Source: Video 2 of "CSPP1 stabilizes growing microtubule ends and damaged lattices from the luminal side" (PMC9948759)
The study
The authors examine how CSPP1, a protein mutated in the ciliopathy Joubert syndrome, affects microtubules, using purified proteins in vitro and cultured cells.

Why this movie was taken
It is a live-cell counterpart to the in vitro assays with the long isoform, CSPP-L. COS-7 cells mildly overexpress GFP-CSPP-L (green) and EB3-mCherry (magenta), a marker of growing microtubule ends; microtubules themselves carry no separate label. TIRF microscopy, both colours acquired simultaneously. Three numbered panels (1-3) are shown side by side, apparently the three events of Fig. 1 G; white arrowheads point to the events of interest. The caption gives 100 ms per frame over 50 s, played at 20 frames per second; the file has about 252 distinct frames, so the exact interval or total time is unsure. A clock starts at 0.0 s but is not visible in the last frame. Scale bar 2 µm.

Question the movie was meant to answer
Where is CSPP-L on microtubules in living cells relative to EB3, and how do the microtubule ends at the arrowheads behave over time?

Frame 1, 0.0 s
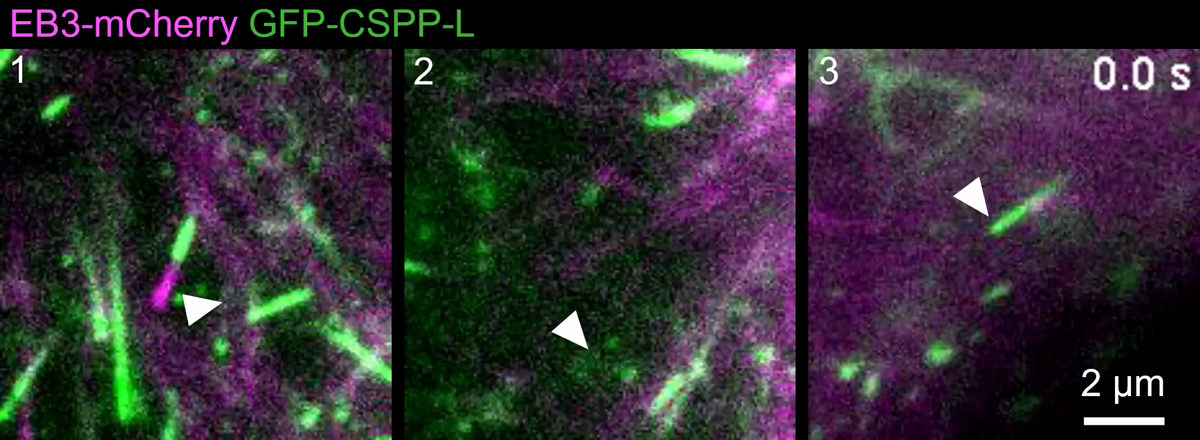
Microtubules in these COS-7 cells grow and shrink by gaining or losing tubulin, mostly at their plus ends. In other work, EB3 has been shown to recognise the freshly added, GTP-cap-related lattice, so a comet marks a growing end and fades when growth stops. Losing the cap normally leads to catastrophe and rapid shortening, unless something stabilises the lattice. The movie asks where CSPP-L sits relative to that cap, and whether ends carrying it grow, pause or shrink.

CSPP-L already occupies discrete microtubule stretches, many of them short rods about a micrometre long, rather than coating the network evenly. In panel 1, one microtubule carries a strong EB3 comet with a CSPP-L segment directly behind it, which suggests that the tip is growing and that CSPP-L holds older lattice. The neighbouring CSPP-L segment at the arrowhead has no clear comet, so its end is probably not growing fast. Panel 2's arrowhead marks a site with only faint CSPP-L puncta and no distinct comet, while in panel 3 CSPP-L is concentrated at the marked end of a segment, with some EB3 overlap further along. Bare lattice is invisible here, so these segments need not be whole microtubules, and one frame cannot establish polarity or stability.

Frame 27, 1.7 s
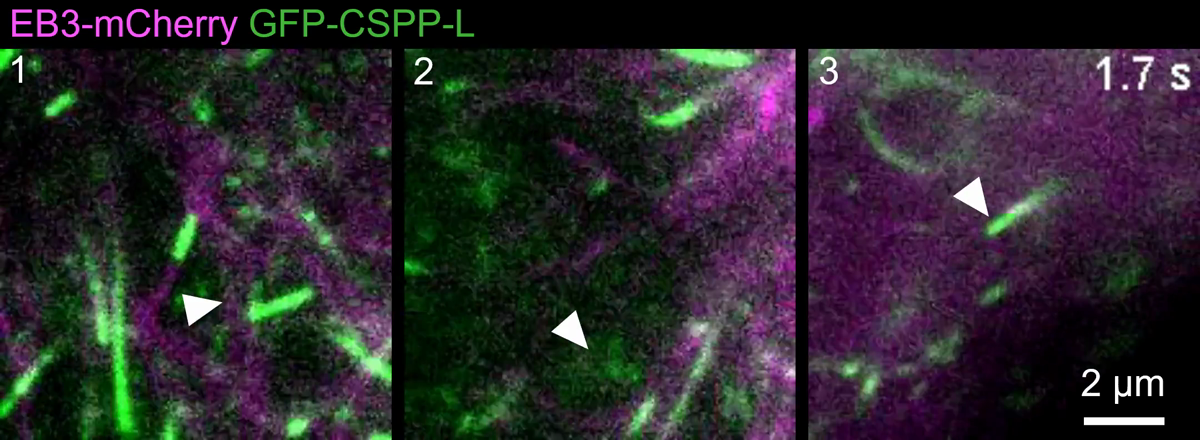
The microtubule tip next to the arrowhead in panel 1 appears to lose its EB3-binding cap after a brief growth burst. Its EB3 comet first advances about half a micrometre away from the CSPP-L segment, then dims along its whole length over roughly the last second, leaving a faint streak. Stalled growth would produce this, as the cap matures and EB3 dissociates without being replenished by new tubulin. The tip tilting out of the TIRF field is a serious alternative, because the comet was still lengthening as it dimmed. Catastrophe may follow, but shortening of bare lattice would be hard to see.

CSPP-L behaves differently: its segment keeps its length and position and does not spread into the newly built lattice, supporting the view that it occupies older lattice and turns over slowly or rebinds in place.

The CSPP-L rod beside panel 1's arrowhead holds both ends without an advancing comet, consistent with pausing. In panel 3 the EB3 patch overlapping the segment creeps a few tenths of a micrometre toward the marked end, so a growing tip is travelling along or across that CSPP-L stretch while the stretch itself stays put. Panel 2's faint puncta only flicker, with no established binding site yet.

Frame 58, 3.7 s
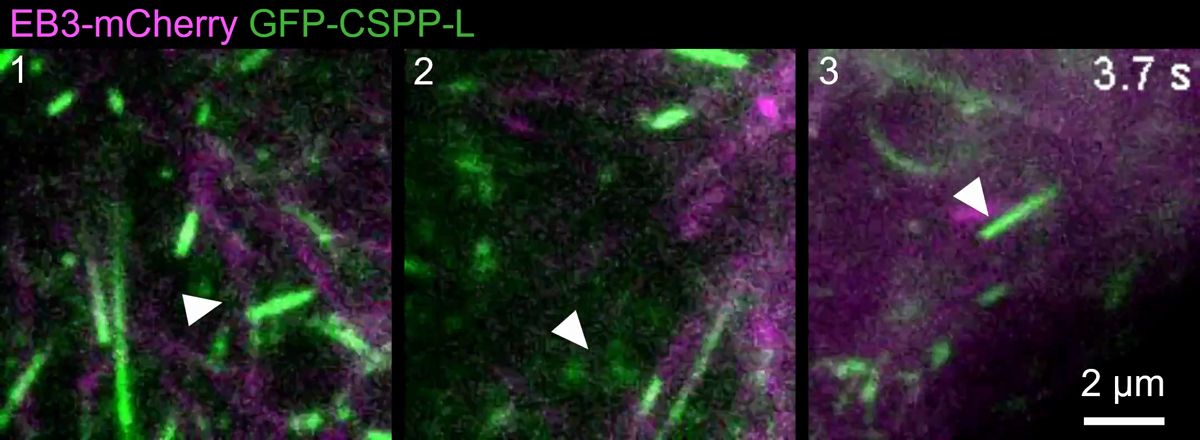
In panel 3, a growing microtubule tip leaves the CSPP-L segment and extends beyond its marked end. EB3 overlapped the middle of the segment, then reached the arrowhead region, and now forms a comet just past the end, having advanced roughly a micrometre. Its track runs at an angle of about 25 degrees to the segment's axis, while CSPP-L stays straight and does not follow the cap. The tip therefore probably belongs to a second microtubule crossing the coated one, rather than growing out of CSPP-L-bound lattice; without a tubulin label a sharp bend cannot be excluded.

A CSPP-L-free comet in panel 2 advances at about 0.7 µm/s, showing ordinary growth nearby. A curved CSPP-L segment there becomes shorter and straighter, perhaps by relaxing, partial unbinding or tilting out of the TIRF field. The arrowhead site remains faint. The CSPP-L rod beside panel 1's arrowhead holds steady while the neighbouring comet has essentially vanished, still without visible shortening of coated lattice.

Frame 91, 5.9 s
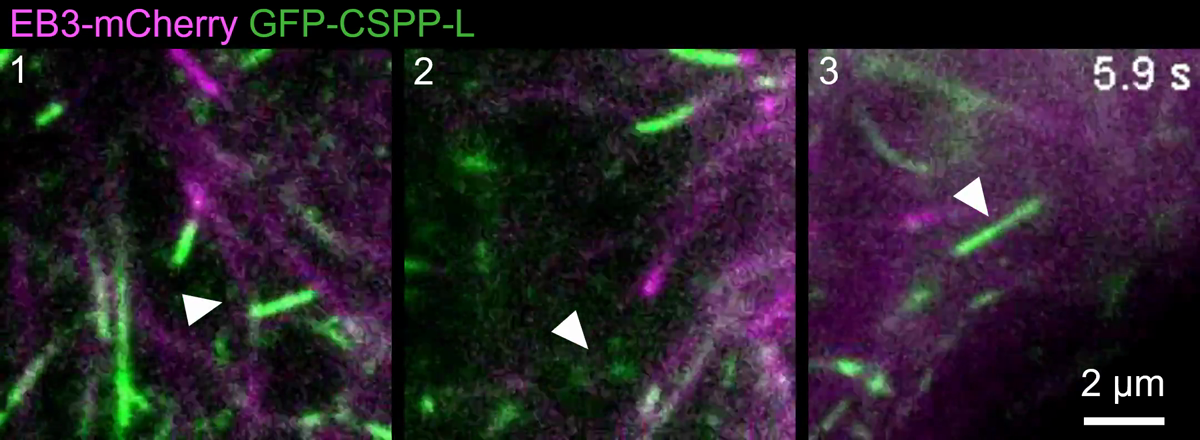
The separation of growing tips from CSPP-L-bound lattice sharpens in panel 3. The EB3 comet keeps growing away, about a micrometre over this interval, on a track offset from the CSPP-L segment's axis, as expected for a second microtubule. The segment's leading end meanwhile moves out by about a micrometre by 5.5 s, while its fainter trailing end follows by only about half a micrometre, so the coated stretch looks temporarily longer, about 2.6 instead of 2 µm. No EB3 marks the leading end, so growth is unlikely. The microtubule is probably sliding and tilting nearer the coverslip, driven by motors or cytoplasmic flow.

In panel 2, a CSPP-L-free tip grows toward the arrowhead site, its EB3 sharpening as it probably comes closer to the coverslip. The curved CSPP-L segment lengthens again, so its earlier shortening was more likely tilt or bending than unbinding.

In panel 1, a strong comet grows into view, and EB3 gathers at one end of the short CSPP-L rod: renewed growth there, or another tip arriving. The rod beside the arrowhead stays put.

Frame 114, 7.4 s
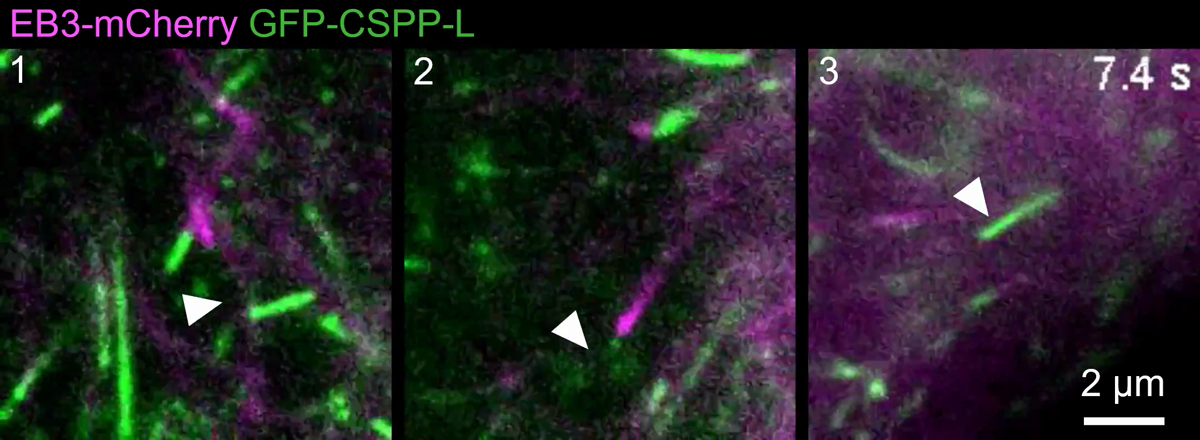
In panel 2, a CSPP-L-bound end may be undergoing rescue, the switch from shrinking back to growth. The end of the upper CSPP-L segment pulls in by about half a micrometre, mostly after 6.4 s. EB3 then appears at that end and extends outward without CSPP-L, as expected if shortening stopped within the coated lattice and a new GTP cap formed. Bending, or a second tip emerging alongside, remains possible.

The other panel 2 tip comes within about a micrometre of the arrowhead, slowing from roughly 1 to 0.5 µm/s at about 7 s. Its EB3 stays bright, so it has not paused, and the faint CSPP-L punctum near the tip was there before the tip arrived, so it is not evidence of loading.

In panel 1, EB3 extends beside the short CSPP-L rod on a diverging track at about 0.75 µm/s, favouring an arriving tip over renewed growth of the rod. The rod beside the arrowhead remains steady. In panel 3, the segment slides forward about half a micrometre by 6.4 s, then holds, while the neighbouring comet advances little and dims, probably as growth slows.

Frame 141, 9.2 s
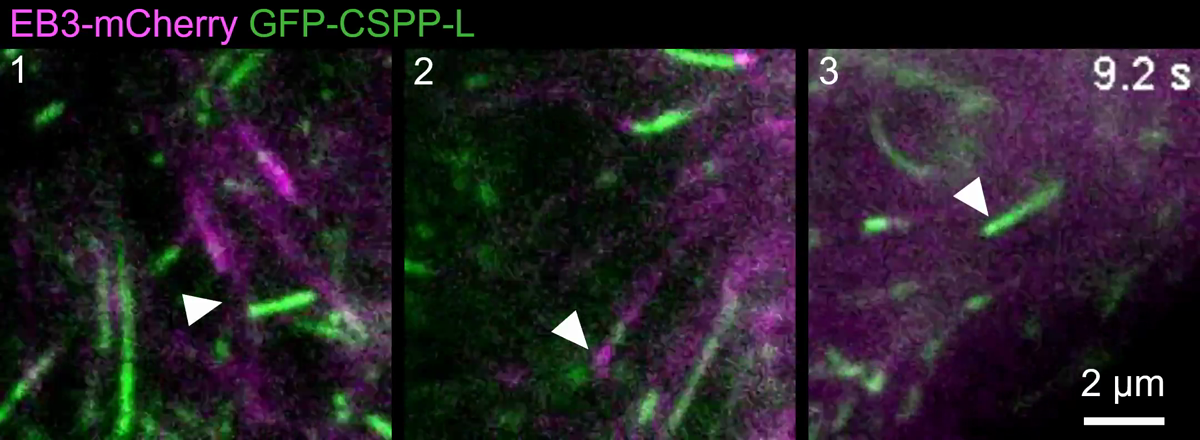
CSPP-L now appears to load onto microtubule tips whose growth is faltering. In panel 3, the comet that passed the marked segment slows to a creep and loses EB3. By about 7.7 s CSPP-L overlaps it, and by 9.2 s it forms a bright half-micrometre segment at the tip, which has still edged forward by about a third of a micrometre and has not shortened. CSPP-L is therefore not confined to old lattice: it can bind recently built ends, probably through lattice changes as growth falters, and may hold them against catastrophe.

In panel 2, the tip at the arrowhead shows the same sequence. CSPP-L rises from about 8.2-8.5 s on lattice built as the tip slowed, roughly 0.7 µm behind the front, and forms a faint stretch of about that length by 9.2 s while EB3 weakens at the tip. The upper segment's EB3 fades by 8.0 s, so the suspected rescue was not clearly sustained, although CSPP-L later extends outward with faint EB3 ahead.

In panel 1, one comet keeps growing at about 0.85 µm/s. The tip approaching the arrowhead slows after 7.8 s to about 0.3 µm/s, and faint CSPP-L starts to appear just behind it by 9 s. The short rod dims and shortens, by depolymerisation, unbinding or leaving the TIRF field.

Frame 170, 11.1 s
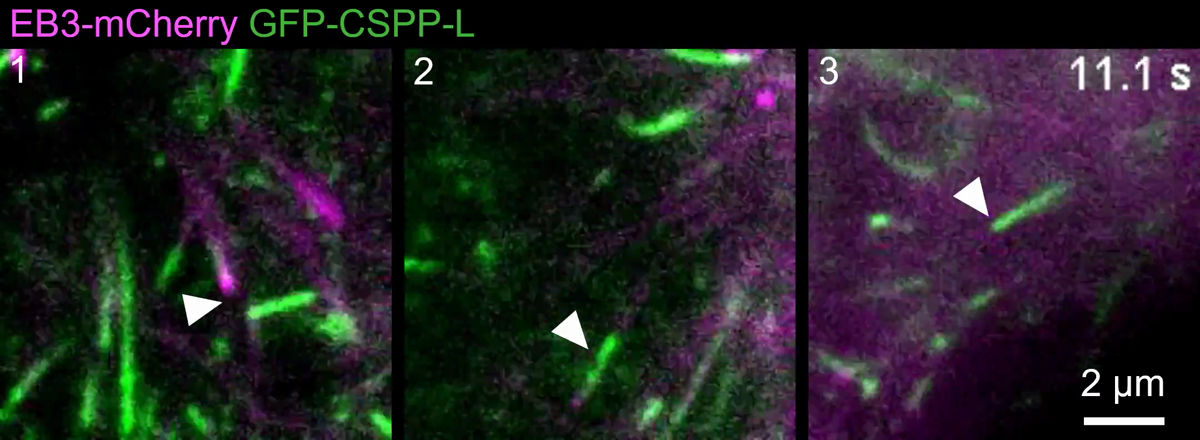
CSPP-L is coating freshly built lattice behind tips that have slowed, without halting them at once. In panel 2, the marked tip grows about another micrometre, at roughly 0.75 µm/s, until about 10.6 s, with weak EB3 still at its end while CSPP-L behind it brightens and expands into a segment over a micrometre long. The tip then barely advances and its EB3 fades, but the coated stretch stays. CSPP-L therefore arrived before growth stopped and may help impose the pause, or simply prefer a lattice altered by the earlier slowing. In vitro, CSPP1 likewise accumulates at ends undergoing growth perturbations and induces pauses there (PMC12170345).

In panel 1, the incoming tip nearly stalls around 9.3-9.9 s as its EB3 dims and CSPP-L overlaps it. By 11.1 s EB3 sharpens again ahead of CSPP-L and the tip advances, so loading need not end growth. This arriving tip, now beside the arrowhead, is probably the marked one. A nearby comet keeps growing at about 0.8 µm/s without a comparable CSPP-L segment. Panel 3's coated segments persist without clear EB3 regrowth, consistent with stable pauses.

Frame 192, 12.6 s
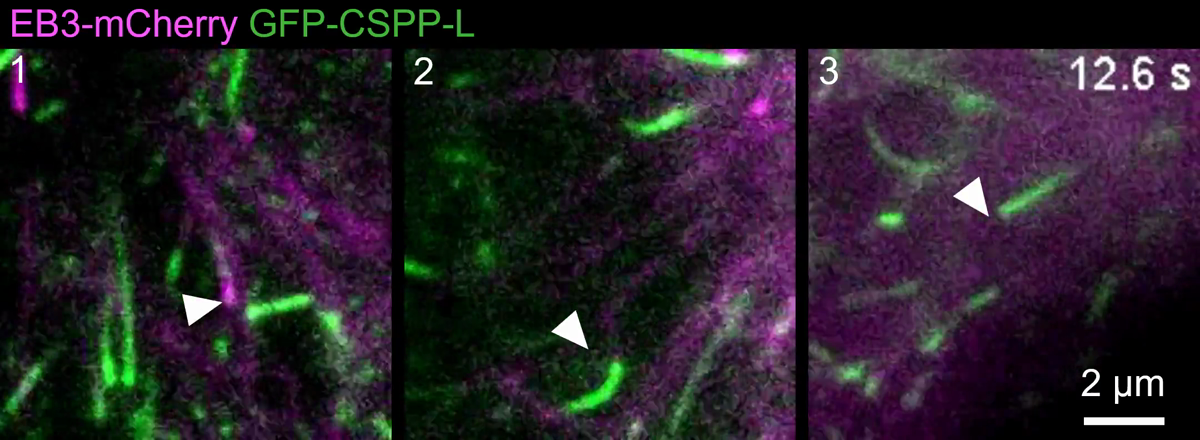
A CSPP-L-coated microtubule end shortens in panel 1. One of the long strands away from the arrowhead loses about 1.2 µm from its end between 11.4 and 12.6 s, at roughly 1 µm/s, while a bright CSPP-L patch further back stays in place. That favours depolymerisation over sliding, although the end lifting out of the TIRF field could look similar. The end has retreated to the edge of this dense patch, as if heavy CSPP-L resists further loss. A neighbouring strand's CSPP-L-rich end moves the opposite way by about a micrometre without a comet, perhaps by sliding.

CSPP-L accompanies two other tip states. Panel 1's marked tip still grows slowly: its EB3 cap stays bright until about 11.8 s, then narrows and dims, having crept forward about 0.4 µm. CSPP-L stays directly behind it, so its binding is compatible with slow growth. The fast neighbouring comet slows and fades after 11.5 s without a comparable CSPP-L segment, so a weakening cap alone does not guarantee loading.

Panel 2's marked tip loses its last EB3, yet CSPP-L spreads from about 1.5 to 2 µm and brightens, suggesting a stabilised, non-growing end. From about 12.1 s this segment bows and shifts away from the arrowhead, probably pushed by motors, flow or the microtubule behind it. Panel 3's segment persists without regrowth.

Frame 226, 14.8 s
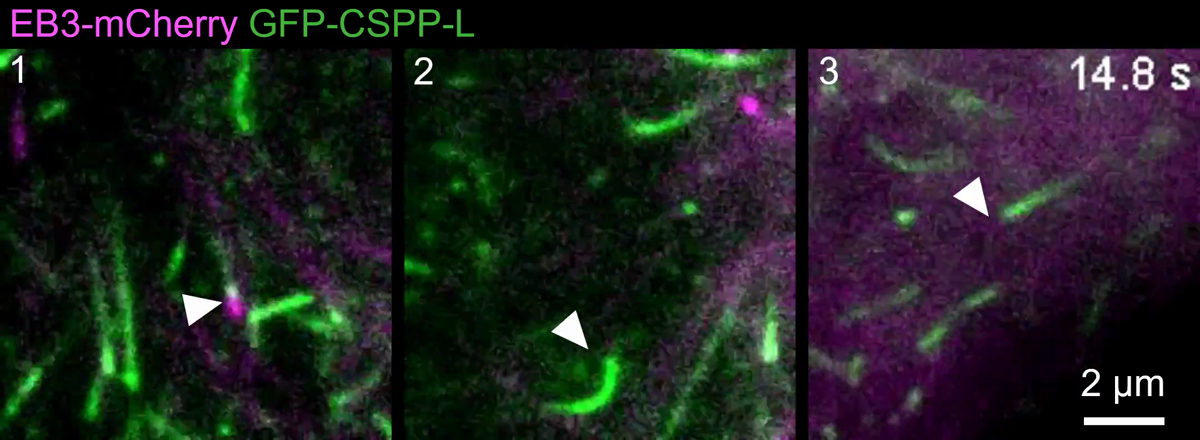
In panel 1, the marked tip pauses and then resumes slow growth without visibly shortening. By 13.0-13.3 s its EB3 cap has largely faded and the tip has stopped advancing, as if the GTP-cap lattice had run down. By 13.7 s CSPP-L has concentrated into a compact spot at that end, with EB3 returning over it. EB3 then moves just ahead and is bright again by 14.8 s, so a new cap has probably formed, though net advance is only a few tenths of a micrometre. CSPP-L may have held the failing end long enough for growth to restart, but the order of events alone does not prove cause.

At the far side of panel 2, another EB3-bearing stretch gains CSPP-L as its EB3 weakens and becomes a bright segment about a micrometre long, a further case of loading as the cap declines.

The marked panel 2 segment stays curved and EB3-poor, and panel 3's persists too, consistent with lasting pauses.

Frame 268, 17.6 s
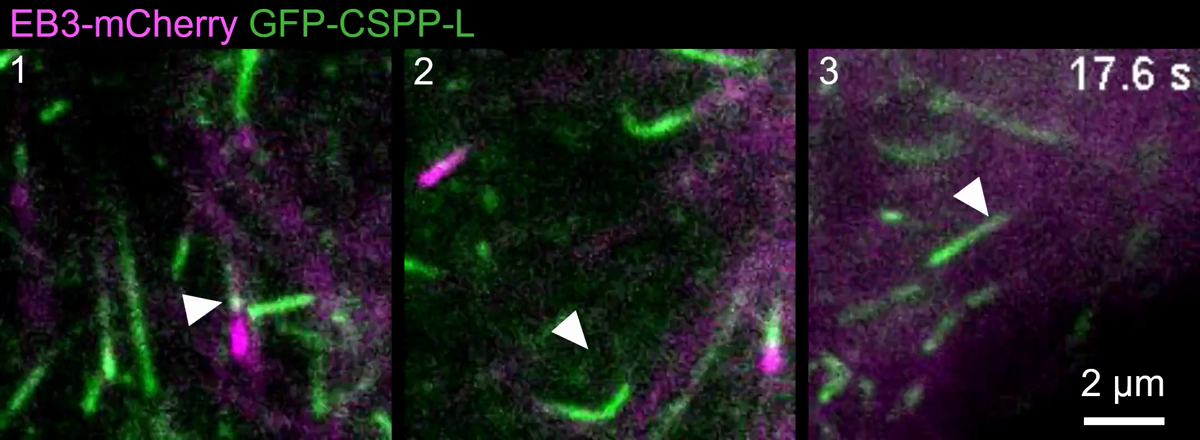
In panel 1 the marked microtubule leaves its slow state and resumes clear growth. Its EB3 cap stays compact and barely advances until about 16.2 s, then brightens and lengthens into a comet whose front gains roughly a micrometre by 17.6 s, at about 0.5 µm/s in the final burst. CSPP-L remains as a small patch at the arrowhead and does not follow, so the CSPP-L-bound end kept its ability to grow, and the new lattice carries little CSPP-L.

A second end at the far side of panel 2 behaves similarly: EB3 reappears at the tip of its CSPP-L segment around 16.2 s and edges outward. Loading there ended in renewed growth, though cause remains unproven. A tip with only a trace of CSPP-L elsewhere in the panel grows at about 1 µm/s.

The marked panel 3 segment slides back by almost 2 µm, more than half of it in about 0.3 s just after 17.0 s, which brings its trailing end to the arrowhead. Both ends move together without clear EB3, indicating transport rather than depolymerisation; so sudden a jump suggests released tension or flow rather than steady motor stepping. Panel 2's marked segment likewise shifts and straightens at similar length.

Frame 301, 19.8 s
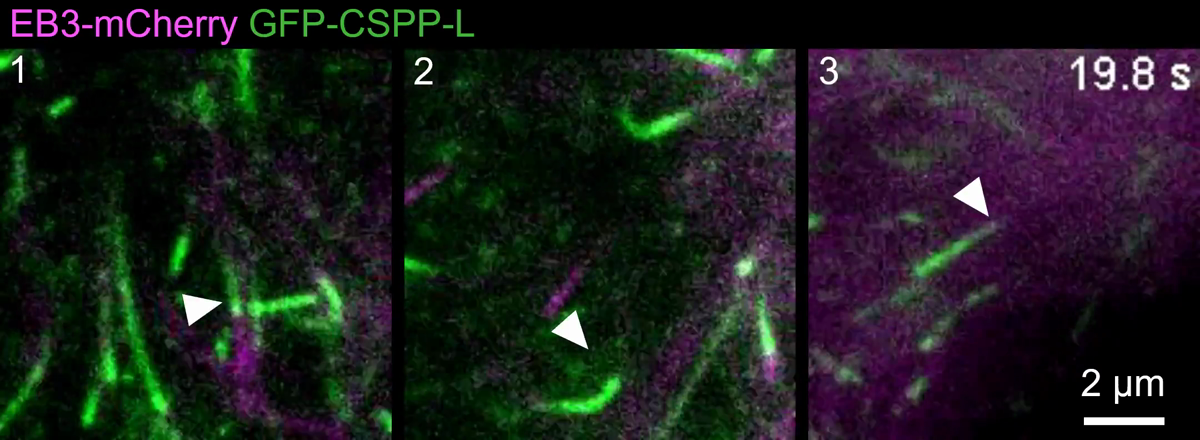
CSPP-L-bound ends again lose their EB3 caps without visible shortening. In panel 1, the regrowing tip keeps advancing as its EB3 thins, with the front moving at up to about 0.8 µm/s until 19.3 s. It then stalls near 19.6 s, and EB3 decays to a diffuse streak. The early thinning therefore came while growth continued, perhaps from tilting out of the TIRF field, and cap decay with slowing growth fits only the last part. CSPP-L stays at the arrowhead and becomes clearer on the lattice behind it, but has not spread along the newly built stretch. A CSPP-L segment emerging beyond the neighbouring rod's far end from 19.0 s could be loading or a bent microtubule entering the TIRF field.

In panel 2, a new tip appears around 17.9 s and grows toward the arrowhead, at roughly 0.6 µm/s, before dimming; no clear CSPP-L has loaded yet. At the panel's far side, EB3 fades while CSPP-L extends slightly toward that tip. A nearby CSPP-L-coated end gains a compact spot overlapping EB3, possibly early regrowth.

The marked panel 2 segment persists. Panel 3's slips back only a few tenths of a micrometre. The short CSPP-L patch on panel 3's other tip dims sharply from about 18.5 s, so coating there is not permanent, or the tip is leaving the TIRF field.

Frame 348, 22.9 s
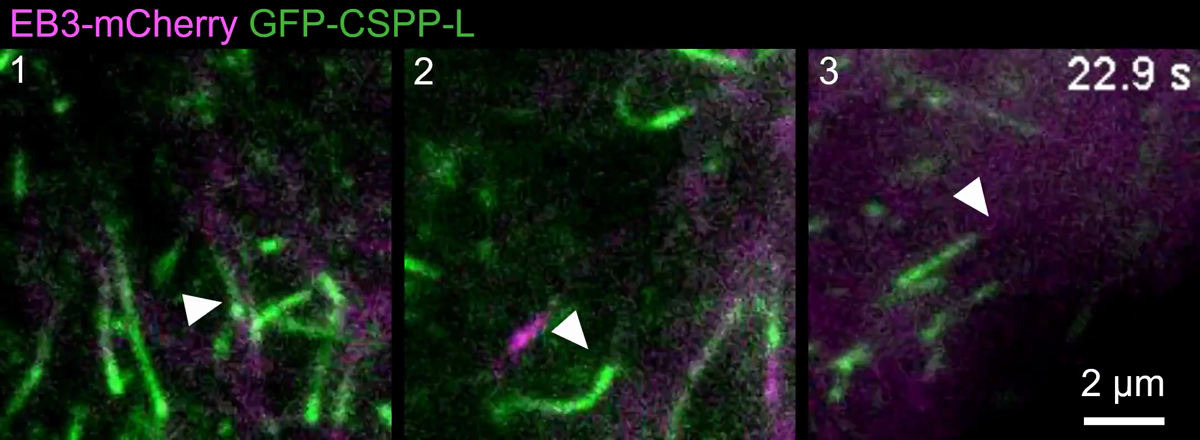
A growing tip in panel 2 strengthens its EB3 cap instead of losing it. The tip fades to a thin streak around 20.3 s, then builds a compact, bright comet by 21.3-21.8 s and grows past the arrowhead at about 0.4-0.5 µm/s on average. The earlier dimming was therefore temporary, from slowed growth or tilt out of the TIRF field, and CSPP-L has not clearly loaded.

At the panel's far side, EB3 is again strong on the end of a CSPP-L segment and edges outward, so my "fading" there was also a transient and this end can regrow. The compact EB3-overlapping spot nearby fades by about 20.8-21.3 s, so no regrowth followed.

The marked panel 2 segment lengthens by about a micrometre at its end away from the arrowhead, without EB3, suggesting CSPP-L spreading or lattice tilting into the TIRF field. In panel 1, EB3 beyond the arrowhead decays while the CSPP-L spot persists, consistent with a pause, although uncoated lattice could shorten unseen. Panel 3's segment slides back about half a micrometre, mostly by 20.8 s, without shortening.

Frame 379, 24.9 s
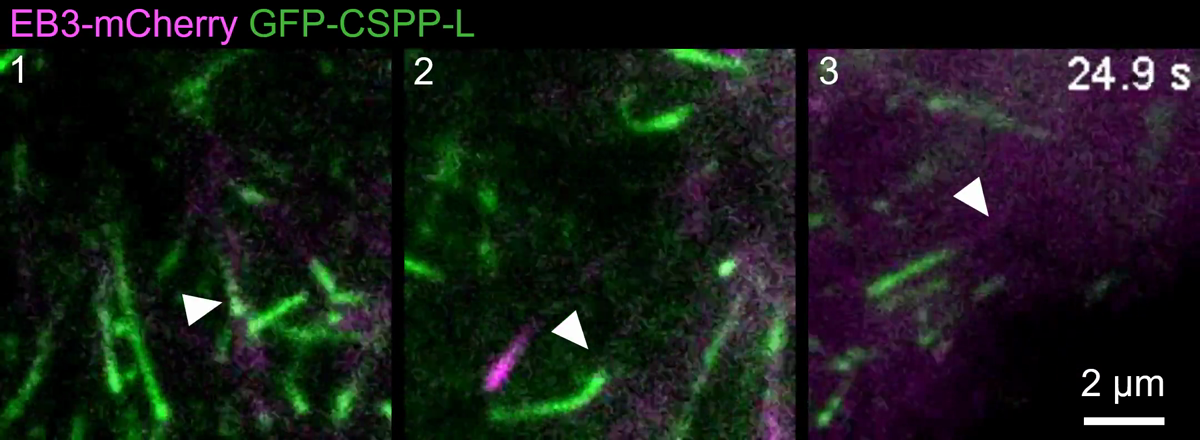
In panel 2, CSPP-L loads behind a growing tip that then speeds up again. The tip slows to about 0.3 µm/s and its EB3 cap dims from about 23.2 s. By 23.4-23.8 s a CSPP-L patch appears on lattice just behind it. The patch then stays in place while EB3 sharpens and the tip runs on at about 0.7 µm/s, advancing roughly a micrometre over the interval. This repeats the link between slowed growth and loading and again shows that loading need not stop growth, although brief tilting could contribute to the dimming. The patch is much fainter than the marked segment. The tip is heading away from the arrowhead's marked site, so it is probably a different microtubule from that segment, which keeps its length and shifts only slightly.

At the panel's far side, the EB3-bearing end moves outward until about 23.8 s and then fades, probably as growth slows. Nearby, a compact CSPP-L spot builds up by 24.6 s close to a coated microtubule's end, either by local loading or by end-on tilt.

In panel 1, the CSPP-L spot persists with only weak EB3, prolonging the apparent pause, while neighbouring segments shift and bend. Panel 3's segment slides back another 0.7 µm or so, mostly after 23.8 s, both ends together, again consistent with transport rather than shortening.

